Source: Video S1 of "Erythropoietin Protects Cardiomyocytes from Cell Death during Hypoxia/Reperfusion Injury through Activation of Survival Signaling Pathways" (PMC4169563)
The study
The authors expose H9C2 cells, a myoblast line derived from embryonic rat heart, to 8 h of hypoxia followed by reoxygenation, as a culture model of ischemia/reperfusion. They test whether pretreatment with the hormone erythropoietin (EPO) changes cell survival, reactive oxygen species, mitochondrial membrane potential, calcium and Akt signalling.

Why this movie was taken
It is the control for the live calcium imaging, with cells kept under normal oxygen, without hypoxia/reoxygenation or EPO. Companion movies show hypoxia/reoxygenation without and with EPO pretreatment. Cells were loaded with 4 µM Fluo-4 AM, a calcium dye (green, brighter when calcium is higher); the caption says 30 min loading, the methods say 15 min. There is no separate marker for mitochondria or nuclei. Single panel, confocal time series, 512 × 512 pixels. The paper gives "about 0.2 secs for 15 mins", which does not fit the 116 frames in the file, so the real frame interval is unsure. No clock or scale bar is visible.

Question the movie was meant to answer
How is the calcium signal distributed within untreated cells, and does it change during imaging?

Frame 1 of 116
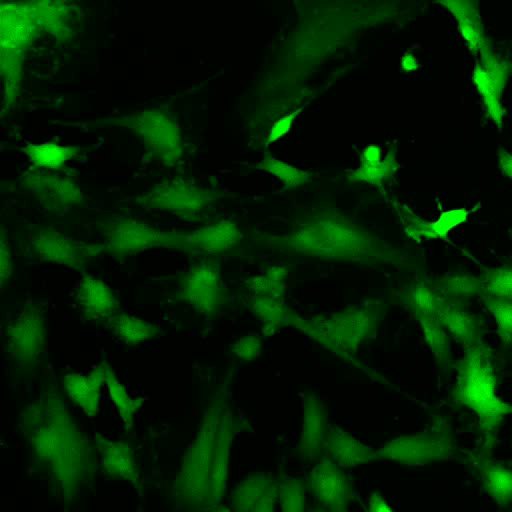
These H9C2 myoblasts are holding their calcium at what is probably a resting level under normal oxygen. Most cells carry a weak to moderate Fluo-4 signal spread smoothly through the cell body and fading into thin processes. In cells like these, pumps in the plasma membrane and endoplasmic/sarcoplasmic reticulum keep free cytosolic calcium near 100 nM, against millimolar levels outside, and mitochondria take up calcium when it rises locally. Undifferentiated H9C2 cells generally do not beat, so rhythmic transients are not expected, though spontaneous release or waves are possible. Hypoxia/reoxygenation can starve the pumps of ATP and overload cytosol and mitochondria; this control asks what happens without that stress.

The population is already uneven. Spread, spindle-shaped cells are dim, while several compact or rounded cells are much brighter, some nearly saturated. Those may be stressed cells with raised calcium, but Fluo-4 is not ratiometric, so greater thickness or dye loading could explain it equally well. The brighter centres of many cells fit a thick nuclear region, since cleaved Fluo-4 also enters nuclei. One broad cell shows a faintly uneven perinuclear zone, but without an organelle marker I can't assign it to mitochondria. A single frame cannot show whether any of these levels are stable.

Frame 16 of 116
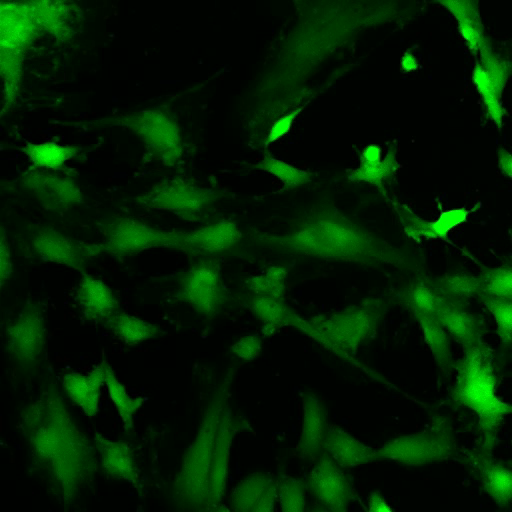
The myoblasts show no calcium signalling events: over these first 16 frames no cell flashes, no wave crosses a cell or passes to a neighbour, and Fluo-4 keeps the same distribution, smooth through the cell bodies and strongest over their thick centres. The typical cell holds its signal to within about 1%. This fits calcium leak and entry being balanced by pumping, as expected of unstimulated cells with enough ATP, although the frames show only the balance and not the pumps.

The compact, bright cells keep their shape and processes, with no new blebbing or sudden loss of dye. Their signal is therefore a sustained state rather than a transient caught at its peak, which still leaves raised resting calcium, thickness or heavier dye loading as explanations. The thin sheet spread beside the near-saturated cell has already faded by about 8%, and the star-shaped cell by about 3%. That could be falling calcium, bleaching, dye leakage or a small focus shift. The brightest cell bodies are at saturation, so a rise or a fall there could go unseen. With the frame interval unsure, brief events between frames can't be excluded either.

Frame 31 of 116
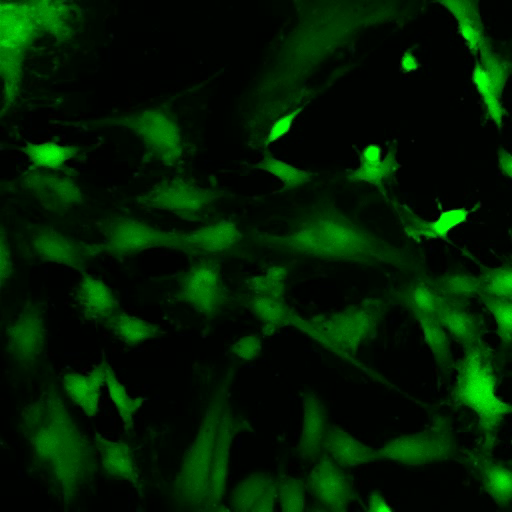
The myoblasts still show no calcium transient, travelling wave or population-wide rise, but a slow dimming is now clear in many of them. The typical cell has lost about 5% of its starting Fluo-4 signal and the star-shaped, bright cell about 11%, well beyond the frame-to-frame variation of under 1%. A fall in free calcium, bleaching and dye leakage would all look like this, so dimming alone doesn't show that the cells are lowering their calcium.

Cells do not dim alike. The thin sheet beside the near-saturated cell has faded by nearly a fifth, while the broad cell, the small rounded cell and the rounded, bright body are unchanged. Bleaching at one rate would lower all of them in proportion, so calcium, dye retention or focus must differ between cells, although saturation could hide a fall in the bright body.

Whatever makes the compact cells bright is not visibly spreading. H9c2 cells express connexin-43 (PMC3825321), but these frames don't show whether these cells are coupled. The bright cells keep their outlines and fine processes with no sudden dye loss, which argues against rupture, though not against milder stress.

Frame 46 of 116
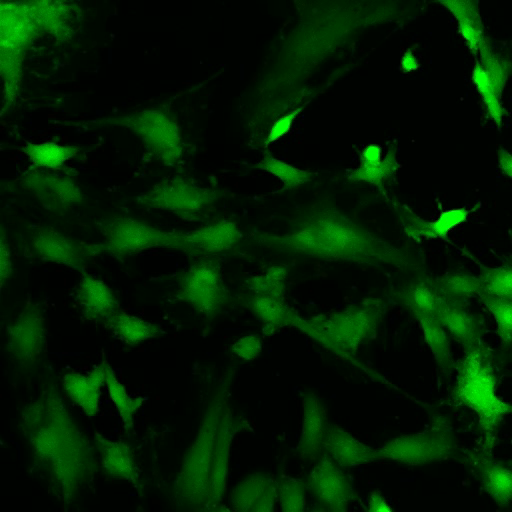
The myoblasts still show no flash or wave of calcium, but slow changes now run in opposite directions. The star-shaped cell has lost about 16% of its starting Fluo-4 signal, while the broad cell's centre has gained about 5% and the small, rounded cell above the long, paired spindle cells nearly 10%. Calcium could be creeping up in the two brightening cells, or the focal plane could be moving through cells of different heights. Uniform bleaching would give only the losses.

The small, rounded cell shows no burst: its signal climbs gradually through this interval, after being flat before, and keeps its outline.

The large, bright cell with a ragged margin becomes slightly grainier but its average signal barely changes over this interval, so I don't read the grain as local calcium release or mitochondrial uptake. This cell also shows that a strong signal isn't confined to the small, compact cells. Rounding alone therefore can't explain all the brightness, although local thickness, overlapping cells, dye load or higher resting calcium still could.

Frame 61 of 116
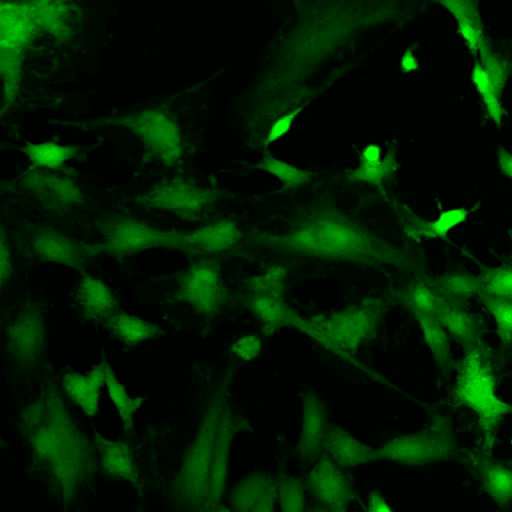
The small, rounded cell has now clearly brightened, the first large, sustained rise in the movie: its Fluo-4 signal is about a quarter above its flat starting level. Its smooth interior is also breaking into a mottled pattern, with a dark pocket near its pointed end. Rising calcium could explain the gain, but the cell's margin sharpens at the same time, so the cell may instead be coming into focus. The climb is gradual, with no wave and no spread to neighbours.

The other myoblasts drift more slowly. The broad cell's centre is about 10% above its start, the typical cell about 9% below, the ragged cell also about 9% below and the star-shaped cell nearly a quarter below. Repeated laser scanning can generate reactive oxygen species and push calcium up, so light stress cannot be ruled out in the brightening cells. There is no blebbing or new rounding, and most cells are dimming rather than brightening.

The triangular, flattened cell beside the long thin process contains small dark spots that stay in place. They are probably vesicles, vacuoles or other dye-excluding structures rather than local falls in calcium, which should diffuse away. Without an organelle marker, their identity and any mitochondrial share of the signal remain open.

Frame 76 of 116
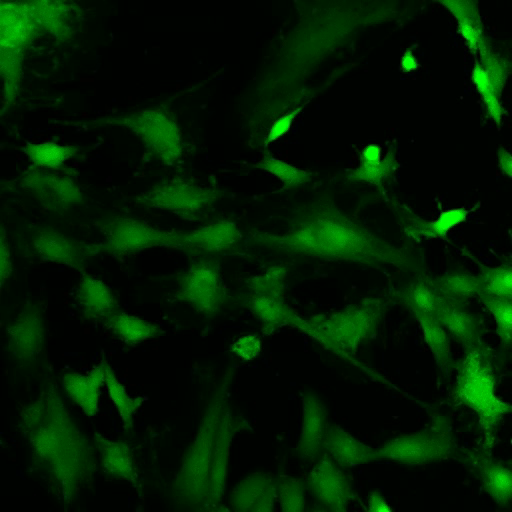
The small, rounded cell keeps brightening, and its Fluo-4 signal is now about half as high again as at the start. The rise is strongest toward its margin, while its centre gains less, so a brighter rim and dark pockets stand out against the cytoplasm. Its outline stays nearly the same size and grows sharper. The pockets are probably vesicles or vacuoles that exclude the dye. They sit where they did at frame 61, so the cell seems to be revealing or strengthening a fixed pattern rather than moving its organelles.

Two explanations remain. Calcium may be rising in a stressed or loosely attached cell, or the cell and the focal plane may be moving relative to each other, so that a sharper section through its cytoplasm replaces a blurred one. Free calcium evens out quickly across a cell this small, so the patchiness itself points to structure rather than to local calcium signalling. The cell shows no blebbing or dye loss.

Elsewhere the myoblasts show no flash or wave. The broad cell's centre is about 15% above its start, while the star-shaped cell has lost about 30% and the ragged cell about 15%, both dimming steadily.

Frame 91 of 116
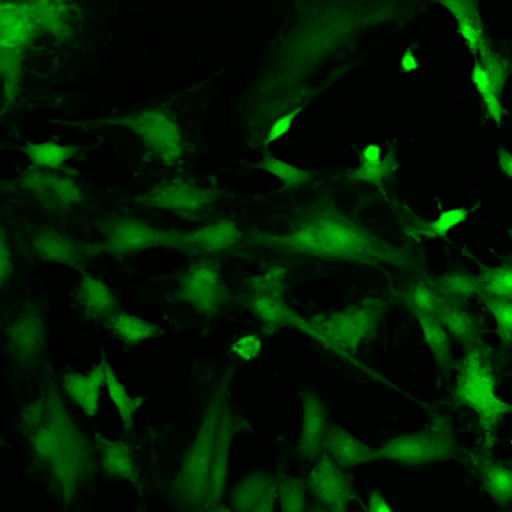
The small, rounded cell continues its slow rise, and its Fluo-4 signal is now more than three-quarters above its starting level. Its rim has brightened more than its centre, and the dark pockets keep their places from frame to frame, so its organelles or vacuoles are not visibly moving. The brightening is whole-cell and sustained. Calcium could therefore be rising there, but the growing edge sharpness and contrast would also follow if the cell were coming into focus.

Neighbouring structures give some support to a focus change. The long thin process beside the triangular cell stands out more strongly than before without widening, and the broad cell's centre has risen further, to about 22% above its start. Focus alone need not explain both, since calcium could also be rising in these cells.

No cell shows a flash or a wave, and neither the near-saturated cells nor the rounded cell recruits its neighbours. Most myoblasts remain dimmer than at the start, the ragged cell by about a fifth and the star-shaped cell by a third. The rounded cell keeps its dye without blebbing, so it may be stressed or loosely attached, but it isn't visibly rupturing.

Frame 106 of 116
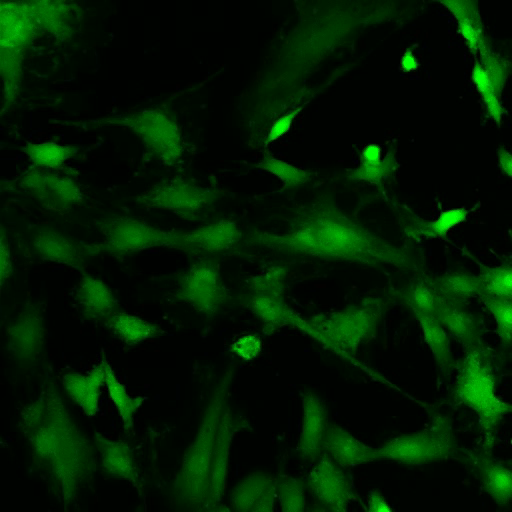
The small, rounded cell's rise is levelling off: its Fluo-4 signal gains a little more and then settles near 1.85 times its starting level. Its mottled pattern stays fixed, and it neither swells, blebs nor loses its dye. If calcium did rise, it reached a new level rather than overloading and rupturing the cell. If the cell came into focus, the plateau would mean that the movement has slowed there.

Other myoblasts keep drifting. The broad cell's centre holds about 21% above its start, and the curved and elongated cells near the paired spindle cells are brightening, after dimming slightly earlier. The ragged cell is now about a quarter below its start and the star-shaped cell more than a third. No cell shows a transient or a wave.

For the control's question, the signal is diffuse through most cell bodies and stronger over thick centres, but it is not free of drift. Even without hypoxia/reoxygenation, one cell nearly doubles and many lose signal. A slow rise in a single cell of the companion movies would therefore be weak evidence of injury. It would need many cells changing together, or loss of cell integrity, to stand out from this control. Absolute and mitochondrial calcium remain unknown, and saturated cells could hide a rise.

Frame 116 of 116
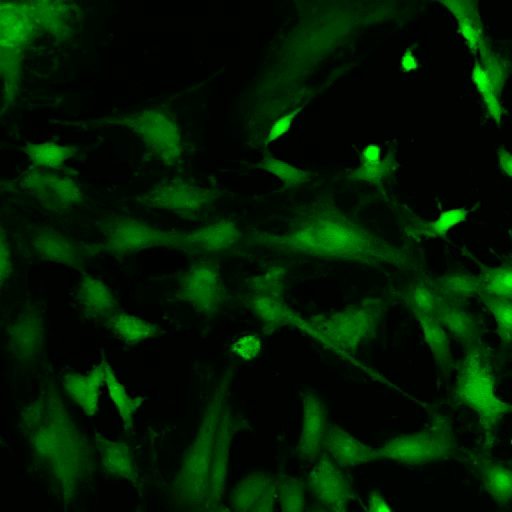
The myoblasts end the recording without any calcium transient or wave, but not at the levels where they began. The ragged cell has dimmed steadily to about 28% below its start and the star-shaped cell to nearly 40% below. Fading at this scale reflects falling calcium, bleaching, dye leakage, focus, or a mixture. The small, rounded cell holds its plateau near 1.85 times its starting signal, mottled yet intact, so its rise did not end in dye loss or rupture within this movie.

The curved and elongated cells brighten a little further, and the long thin process is at its most distinct. A continuing focus change would do this, though it doesn't exclude calcium rising in some cells.

For the control, Fluo-4 stays diffuse through most cell bodies and no coordinated rise or spread occurs. That fits oxygenated cells matching calcium entry to removal, with slow drifts that a single-wavelength dye can't assign. The movie has one limit beyond those already noted: nothing was added to provoke calcium release, so it doesn't show how strongly these dye-loaded cells would respond. Comparing their level with the hypoxia/reoxygenation cells would need matched loading and settings, or a calibration.

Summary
H9C2 myoblasts under normal oxygen keep cytosolic calcium low by balancing entry and leak against pumping into stores and out of the cell, with mitochondria as a further buffer. That machinery is known from other work; Fluo-4 shows only the outcome. From frame 1 to 116 (real times unknown), no cell shows a flash or wave, and none recruits its neighbours. A cell-scale event of about 10% or more lasting a few frames would have been visible outside saturated cells. Signal stays diffuse in most cell bodies, weaker in processes, and very uneven between cells.

Slow drifts run beneath this quiet. The typical cell loses about 16% of its signal, the ragged cell 28% and the star-shaped cell nearly 40%. The broad cell's centre gains about 20%, mainly over frames 31–91. The small rounded cell is flat to frame 31, then climbs to about 1.85 times its start by frame 100 and plateaus, becoming mottled with a bright rim and dark pockets in fixed positions. Its edge and the long thin process become more distinct, so slow focus change probably contributes. No cell visibly blebs anew or ruptures.

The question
The movie answers it partly. Distribution is fairly clear at whole-cell level: diffuse, usually strongest over thick centres, weak in processes, and different from cell to cell (frames 1, 31, 116). Mitochondrial and nuclear shares cannot be separated without markers. Over time there is no population-wide rise or visible transient, but the signal is not constant: most cells dim, a minority brighten, and one nearly doubles (frames 31, 61, 91, 116). Calcium, bleaching, dye leakage and focus could each contribute, and bleaching at one rate cannot explain opposite trends. Saturation, a non-ratiometric dye and the uncertain frame interval prevent measuring absolute calcium or excluding brief events.

The hypoxia/reoxygenation movie differs in kind: signal starts concentrated over compact central regions, probably nuclei, and rounded bleb-like bodies appear around many cells by frame 12, which this control never shows. Brightness is harder to compare, because cells and background there jump together partway through a scan at frame 41, which suggests a change of settings. In the EPO movie cells also brighten abruptly at frames 4–5, with a higher background.

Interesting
1. The small rounded cell nearly doubles its signal and becomes mottled between frames 31 and 100. Calcium may be rising in a stressed or detaching cell, or focus may be reaching a sharper section with existing organelles. I'm confident of the change, not of its cause. Z-stacks with a ratiometric calcium indicator, a lysosome dye and a viability dye would test this.

2. The broad cell's perinuclear region brightens while compact bright cells dim. Calcium handling or dye retention could differ between cells, or focus could be moving through cells of different heights. I'm confident of the opposite trends and unsure they reflect calcium. Ratiometric Fura-2, or a calcium-insensitive reference dye with focus lock, would separate these.

3. Several compact cells stay much brighter than spread neighbours, although the star-shaped one loses much of its lead. This could mean a subpopulation with higher resting calcium, or simply thickness or dye loading. The difference is clear, its meaning is not. Ratiometric calibration, combined with cell-volume measurement and following each cell's survival, would test it.

